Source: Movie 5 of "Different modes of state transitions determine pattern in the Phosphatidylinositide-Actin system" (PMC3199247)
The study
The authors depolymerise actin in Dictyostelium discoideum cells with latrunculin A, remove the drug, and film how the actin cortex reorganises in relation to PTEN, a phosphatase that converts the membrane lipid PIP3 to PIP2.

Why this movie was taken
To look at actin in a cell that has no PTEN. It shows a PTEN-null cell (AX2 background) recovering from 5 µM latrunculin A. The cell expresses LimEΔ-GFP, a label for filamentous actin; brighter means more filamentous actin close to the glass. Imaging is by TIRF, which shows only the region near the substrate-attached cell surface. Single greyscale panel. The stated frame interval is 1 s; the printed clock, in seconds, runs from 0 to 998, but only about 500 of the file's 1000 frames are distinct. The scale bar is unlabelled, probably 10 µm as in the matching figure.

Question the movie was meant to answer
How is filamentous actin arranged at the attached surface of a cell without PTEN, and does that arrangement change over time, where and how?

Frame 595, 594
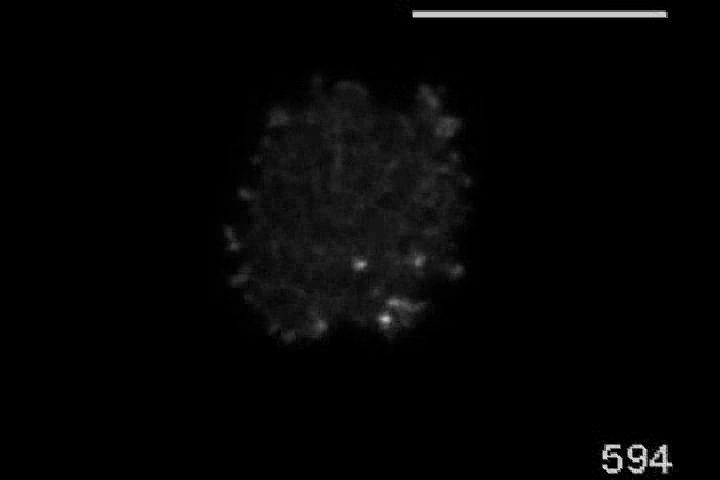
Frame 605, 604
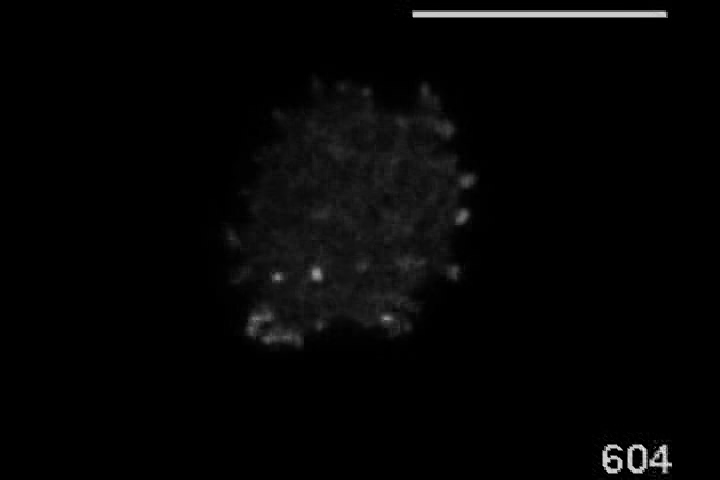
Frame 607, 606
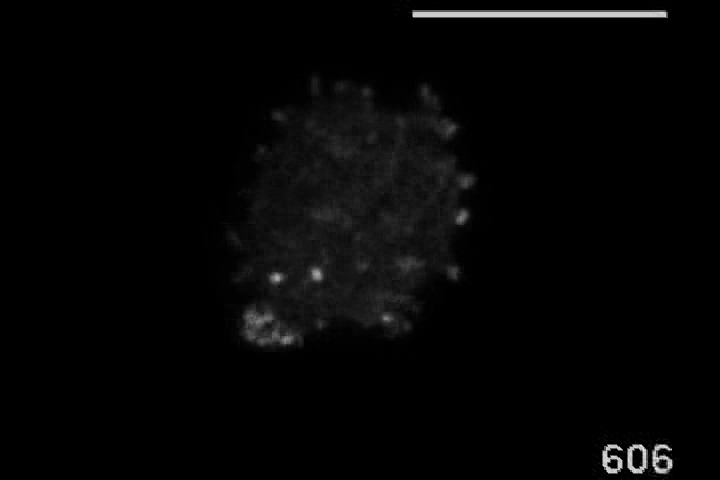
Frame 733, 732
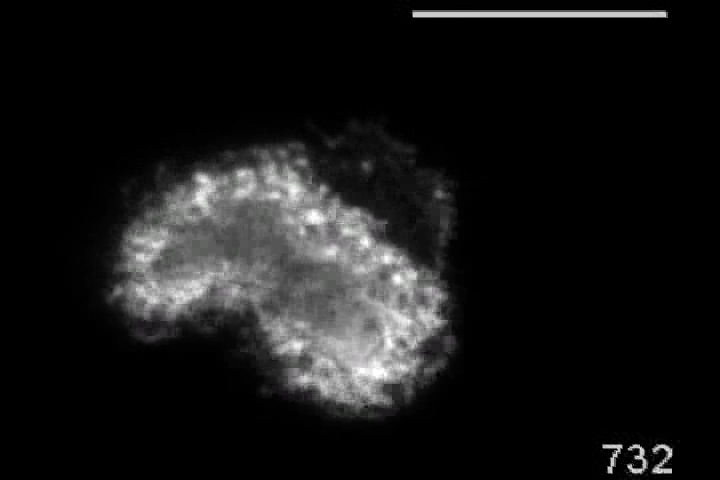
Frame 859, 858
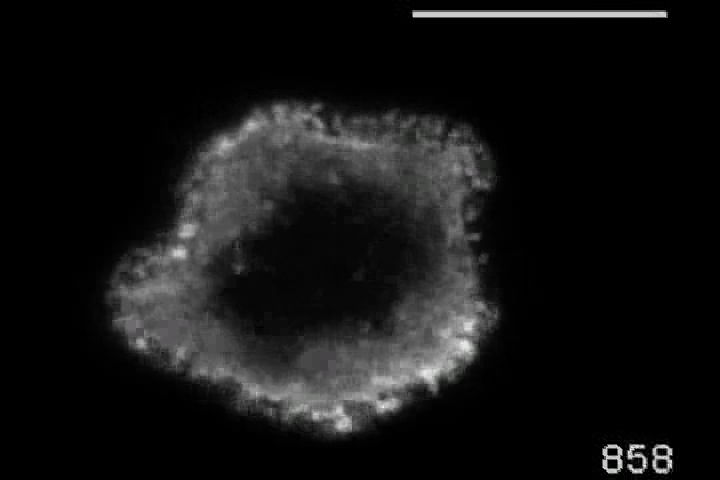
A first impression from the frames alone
The margin indents near the ignition site, refills, and the later rim breaks at nearly the same place about 150 s afterwards. Seen: the domain starts at the lower left at 604-628 s. The margin indents close by at 684-740 s, where the ring interior reaches the edge. The indentation is refilled by about 770 s and the margin looks continuous at 858 s. At 884 s the new rim has a gap and notch at almost the same position, and that stretch fades by 912 s. Inference: the oldest excited cortex may keep a local memory (refractory state, depleted Arp2/3 or adhesion) and fail first again. A fixed weak attachment to the glass could give the same result.

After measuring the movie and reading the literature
Actin ring reopens at an earlier notch
In one amoeba without PTEN, the actin ring lining the cell's underside once broke open about 0.7 µm from a place where the cell edge had caved in and refilled two to three minutes earlier; why it broke there is untested.

A Dictyostelium cell recovering from actin loss repeatedly covers its underside with a dense actin domain, hollows it into a ring, and loses the ring. The lead says that in this PTEN-null cell the ring first fails near where the domain began, at a spot that had indented and refilled.

The sequence is real, once, in one cell. The domain ignited at (273,331) at 608-612 s. Glass point (212,371) lay outside the cell by 0.5-1.5 µm at 690-750 s, was covered again by 770 s and stayed covered until 880 s. The new rim broke there at 884-888 s; its ends curled inward while the stretch faded. Gap and notch are about 0.7 µm apart, but ignition is 2.6-2.9 µm from both. The stronger link is notch to gap.

A memory of age was not shown. The first sector lost (130°) is near the earliest to light (105-125°) and nearly opposite the latest (290-310°). But around the whole margin age does not predict loss (rank correlation 0.07-0.28, no better than many rotations; negative in the earlier cycle), and a late-covered stretch near 310° also failed early, by about 912 s. In the earlier cycle the opening was about 3.3 µm from the notch and the cleft never clearly closed, so the close match did not repeat.

Shape is a serious rival. Until 866 s larger concavities lay elsewhere, and at 856-872 s the right side had the thinnest rim, without opening first. From 870 s, however, the old notch was again the largest concavity, and at 876-880 s its rim was the thinnest. Weak attachment at this spot cannot be excluded: adhesion was not imaged.

In one wild-type cell (Movie 4) five of five PTEN entries began 121-171° from the last sizeable uncovered remnant, though with fainter remnants this falls to roughly 70-130°. Movies 2-3 agree by eye. The authors already report alternating, roughly opposite entry sites. The other null cell (Movie 6) ends before its ring breaks.

The paper shows this cell's notch (Fig 5B, 737 s) and broken ring (Fig 5A, 917 s) without relating them. A model of PTEN-deficient waves already has Arp2/3 or G-actin depletion behind the front.

Verdict: a true single coincidence, probably a PTEN-null example of known one-sided ring opening. Whether side choice is independent of PTEN needs many null cells with interference reflection.

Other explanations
1. Local shape scar or weak attachment at the refilled notch (about 0.35, close to the leading reading). FOR: the gap is 0.7 µm from the notch but 2.9 µm from ignition; a shallow hull defect is seen there at 780-796 s, and by 870-882 s it is the largest on the contour and growing, before the rim breaks at 884 s. AGAINST: up to 866 s the larger concavities were at the upper left (152,208) and right (490,232), and the rim did not break first there. A general glass defect is unlikely because the first-cycle opening lay near (516,224), but weak attachment at this one spot is not excluded. Adhesion was not imaged.
2. Thin rim (contributor, overlaps with 1). FOR: the gap sector was narrowest at 876-880 s (2.2-2.4 µm) and the adjacent 100° sector at 820-840 s. AGAINST: at 856-872 s the right side (340°) was narrowest and did not open first.
3. Coincidence (about 0.2). One event, chosen after viewing; the chance of a match within about 1 µm is estimated (not computed) at several per cent.
4. Compression, focus or display artefact: under 0.03.

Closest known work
Nearest: PMC3199247 (source, opened). Same: horseshoe opening of a toroid from the perimeter on alternating sides in wild-type cells, and fragmenting rings in null cells. Left as new: one null cell whose one-sided opening coincides with an earlier notch.
PMC3669376 (continuum model of PTEN-deficient actin waves; opened in passages): wave-back decay from local Arp2/3 or G-actin depletion, close to the reader's mechanism; treats PTEN-deficient waves as expanding until collapse without retraction. No memory of the ignition site in the passages read.
PMC8479871 (opened in passages): the contact perimeter pins and guides PIP3 waves, related to curvature, in actin-inhibited cells; not a notch-to-gap sequence.
PMC2907310 and PMC2851664: seen in search results only, not opened.

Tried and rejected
Onset/offset scoring with a fixed pivot time was noisy, with many sectors floored at the pivot, and gave negative correlations; replaced by a longest-ray measure, which also fails to support age order around the whole margin. Concavity and band width were tested: neither predicts the gap up to 866-872 s, but both point to it in the last 8-14 s. First cycle: remnant (456,187) at 44-62 s, upper-right notch about (475,152) at 172-256 s, opening about (516,224) at 292-340 s; the opening is about 2.8 µm from the remnant and 3.3 µm from the notch, so the close notch-gap match did not repeat, and the cleft bordered a still-dim area at 229-279 s and never clearly closed. Movie 6 ends with a closed ring. A final contour-depth and permutation script was refused at the call limit; no result from it is used, and no calls remained for further tests at revision.

